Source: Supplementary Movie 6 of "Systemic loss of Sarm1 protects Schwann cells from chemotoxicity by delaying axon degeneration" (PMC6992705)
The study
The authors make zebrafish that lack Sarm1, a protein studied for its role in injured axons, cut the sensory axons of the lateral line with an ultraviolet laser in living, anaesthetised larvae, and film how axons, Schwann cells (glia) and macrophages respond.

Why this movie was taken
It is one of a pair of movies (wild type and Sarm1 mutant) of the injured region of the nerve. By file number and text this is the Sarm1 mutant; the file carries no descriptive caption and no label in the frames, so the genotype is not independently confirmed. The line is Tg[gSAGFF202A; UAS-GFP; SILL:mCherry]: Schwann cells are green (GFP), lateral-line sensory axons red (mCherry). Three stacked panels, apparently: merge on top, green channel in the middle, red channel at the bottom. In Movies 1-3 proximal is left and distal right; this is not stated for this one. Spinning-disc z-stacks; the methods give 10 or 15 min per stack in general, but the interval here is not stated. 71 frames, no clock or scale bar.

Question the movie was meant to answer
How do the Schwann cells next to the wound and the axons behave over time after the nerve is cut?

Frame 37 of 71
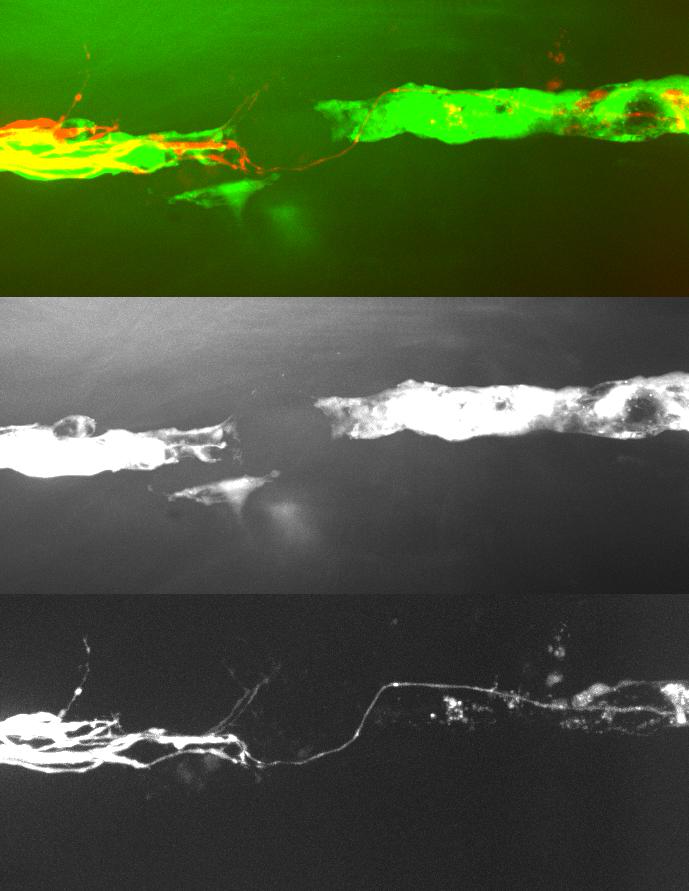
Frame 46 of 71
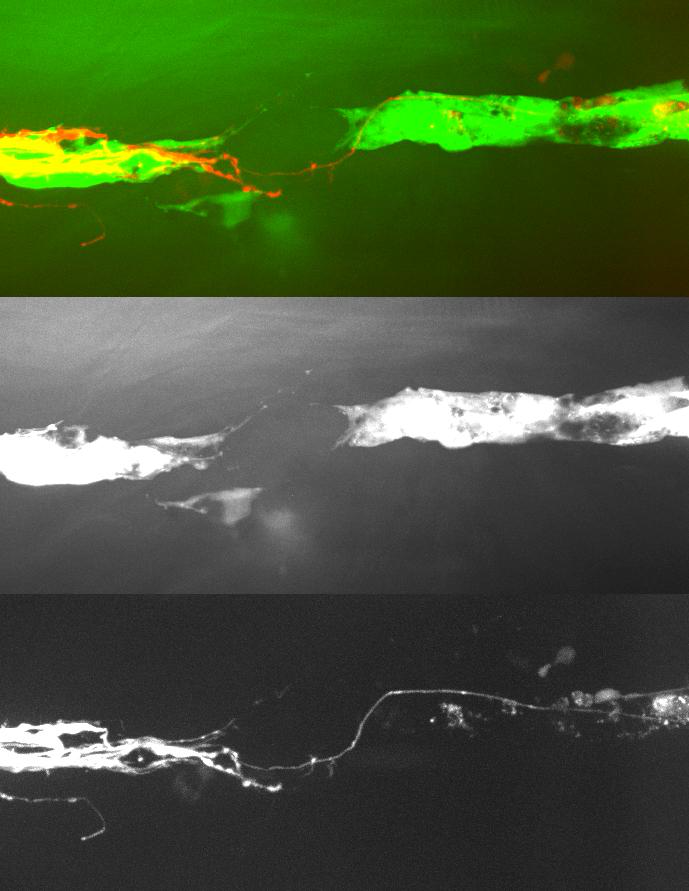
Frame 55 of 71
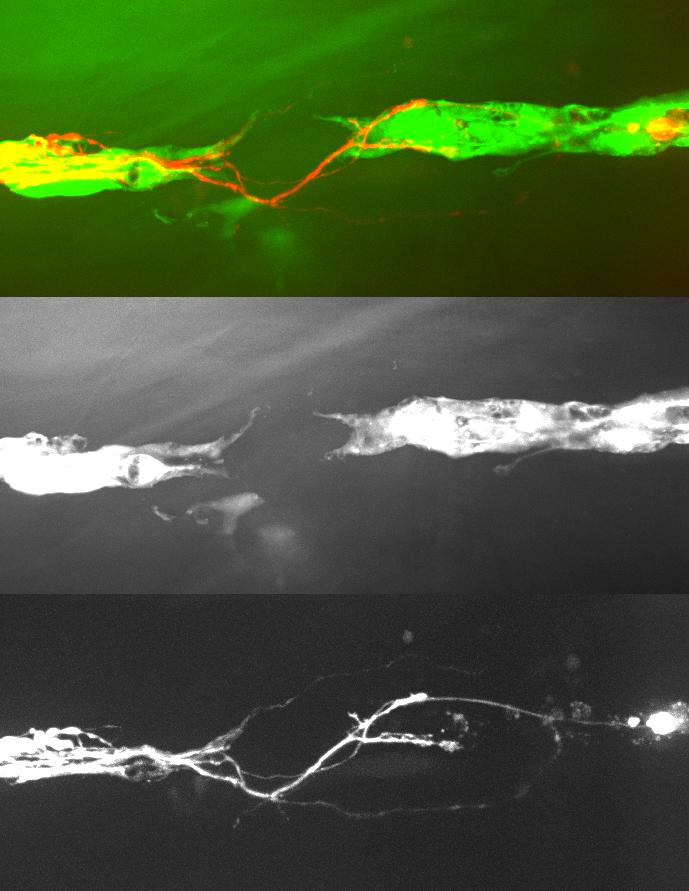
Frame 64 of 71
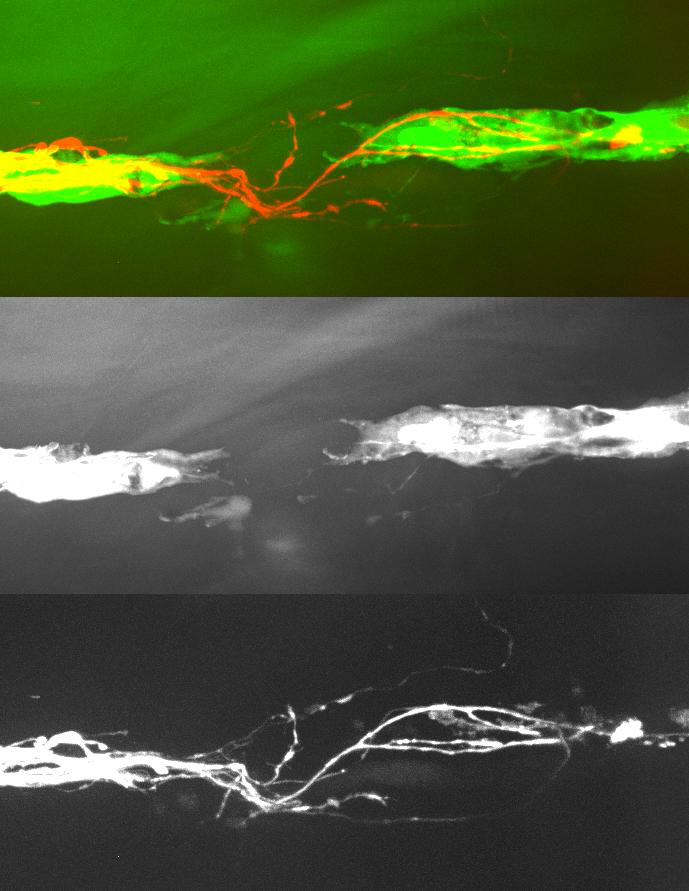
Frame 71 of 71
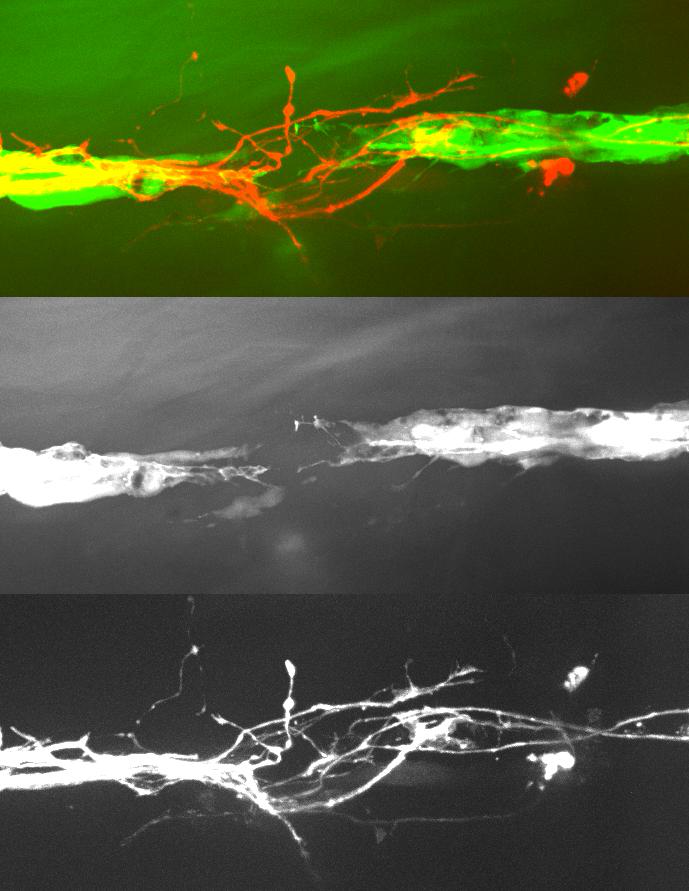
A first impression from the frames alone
Follower axons pass the waist as a debris-laden mass leaves the column. Seen: a bright lumpy mCherry mass moves inside the distal column toward the wound (about 55-64) while follower tips converge on the waist by 61 and do not clearly pass it. By 65 the mass has moved to the nerve's flank at that waist, and at 65-67 a thick axon tip pushes through, with a parallel one by 68-69. Inference: a debris-filled phagocyte may temporarily plug the glial tube, so its exit could release the stalled axons. The thin pioneer had already passed this region (by 37), so only thicker or later axons would be affected. The mass may also leave because the axons push it aside, or the timing may be chance. The notes treat the mass and the axon advance separately.

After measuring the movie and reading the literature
Regrowing axons pause, then swap with debris clump
In one nerve, regrowing axons paused for about three frames at a thin part of the glial column and jumped ahead in the same frame that a debris-filled clump left it, but the pause began while the clump was still some distance away, and whether the clump caused it is untested.

The causal claim, that a debris-filled cell plugs the glial tube and its exit frees the axons, needs removal of the mass, depth information and many nerves. None is available here. What follows is one event in one nerve, in one of six movies.

After the lateral-line nerve is cut, a thin pioneer axon re-enters the distal column of Schwann cells and thicker followers come later. Followers advance at roughly 12-25 pixels per frame until frame 60, then barely move at x about 557-566 through frame 62. A bright lumpy mass lies inside the column ahead of them. Between frames 64 and 65 the two change places: a mass appears on the lower flank at x 540-580, and a bright axon reaches about x 655-675. Image differences show no skipped time. That it is the same mass is inferred.

Against a plug, the mass lies about 35-40 pixels beyond the tips during the pause. At the stopping point there is instead a dim looping neurite, at the edge of a stretch with thin, patchy glial signal. By frames 63-64 a process is already through the waist while the mass is still inside. The single pioneer also paused, in frames 29-31, and jumped about 65-80 pixels by frame 32 past a bright clump that stayed.

Other measurements go the other way. The follower jump and the exit share one interval. The gap to the mass had closed to about 5-15 pixels at 63-64. The pioneer had paused against a dimmer debris cluster that shrank around the time it moved on, so it is not a clean control, and it stopped about 45 pixels short of the followers' stopping place. In Movie 5 a pioneer met no in-tube mass and showed no obvious pause.

I favour ordinary stop-and-go growth with the exit coincidental or minor (about 60%). A true plug is about 15%, axons displacing the mass about 15%; the rest is misread depth or identity, or artefact. Movies 1-5 neither repeat nor refute it.

The source paper shows this movie in Fig. 6f and Supplementary Fig. 4, describing gap crossing, growth along glia and defasciculation only. It mentions mobile axon fragments not associated with macrophages, so the mass may not be a phagocyte. PMC4457030, from the same laboratory, already reports faster growth after debris clearance and stalls ending on glial contact. What is left as new is the timing of one mass leaving.

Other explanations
1) The mass plugs the tube and its exit releases the axons (about 15%). For: exchange of position in one interval; routes converge and stop; points (a)-(c), (e) above. Against: 35-40 px gap during the plateau; a process passes x=560 before exit; the thin pioneer runs alongside the mass throughout.
2) The axons push the mass out or trigger its departure (about 15%). For: a process reaches the mass edge at 63, the mass backs up about 17 px at 64 and is out at 65. Against: one event; the mass also backed up at 57-59 with no axon near; a projection cannot show contact.
3) Mass identity or depth misread: mass and axons in different planes, or the flank mass at 65 is another object (about 8%). The movie cannot exclude it.
4) Splice, time gap or drift (about 2%): not supported.
What the mass is remains unknown: phagocyte or free mobile axon fragment. A similar bright mass sat outside the column at 17-22.

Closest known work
Nearest, opened by keyword: PMC4457030, same laboratory and line. Regenerating axons grow faster after Schwann cells clear distal debris; axons stalled when bridging was delayed and resumed on contact with distal Schwann cells. Same: pause, resumption, faster growth after debris clearance. Left as new: only the timing of one mobile mass leaving a distal waist, n = 1.
PMC4214607 (opened by keyword): pioneer-follower regrowth in the lateral line; no block by a phagocyte in the passages seen.
PMC3780720 (opened by keyword): leukocytes needed for debris clearance; no block-and-release in the passages seen.
PMC6008306 (abstract only): pioneers make a path for followers; followers often stall at the gap in lrp4 mutants.
PMC6935070 (abstract only): residual myelin debris slows regrowth.

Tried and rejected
Time gap or duplicate frames. Automatic front detection fails from frame 63 because mass and axon merge, so 63-65 positions, and the pioneer's at 28-34, are by eye. Green width as a measure of a plug was too noisy. Box intensities as proof of transfer: clipped and rebounding at f66, so only weak support. Movie 5 as a control: no in-tube mass. The pioneer as a debris-free control: not clean, because a dim cluster changed nearby. Searches found no direct match.

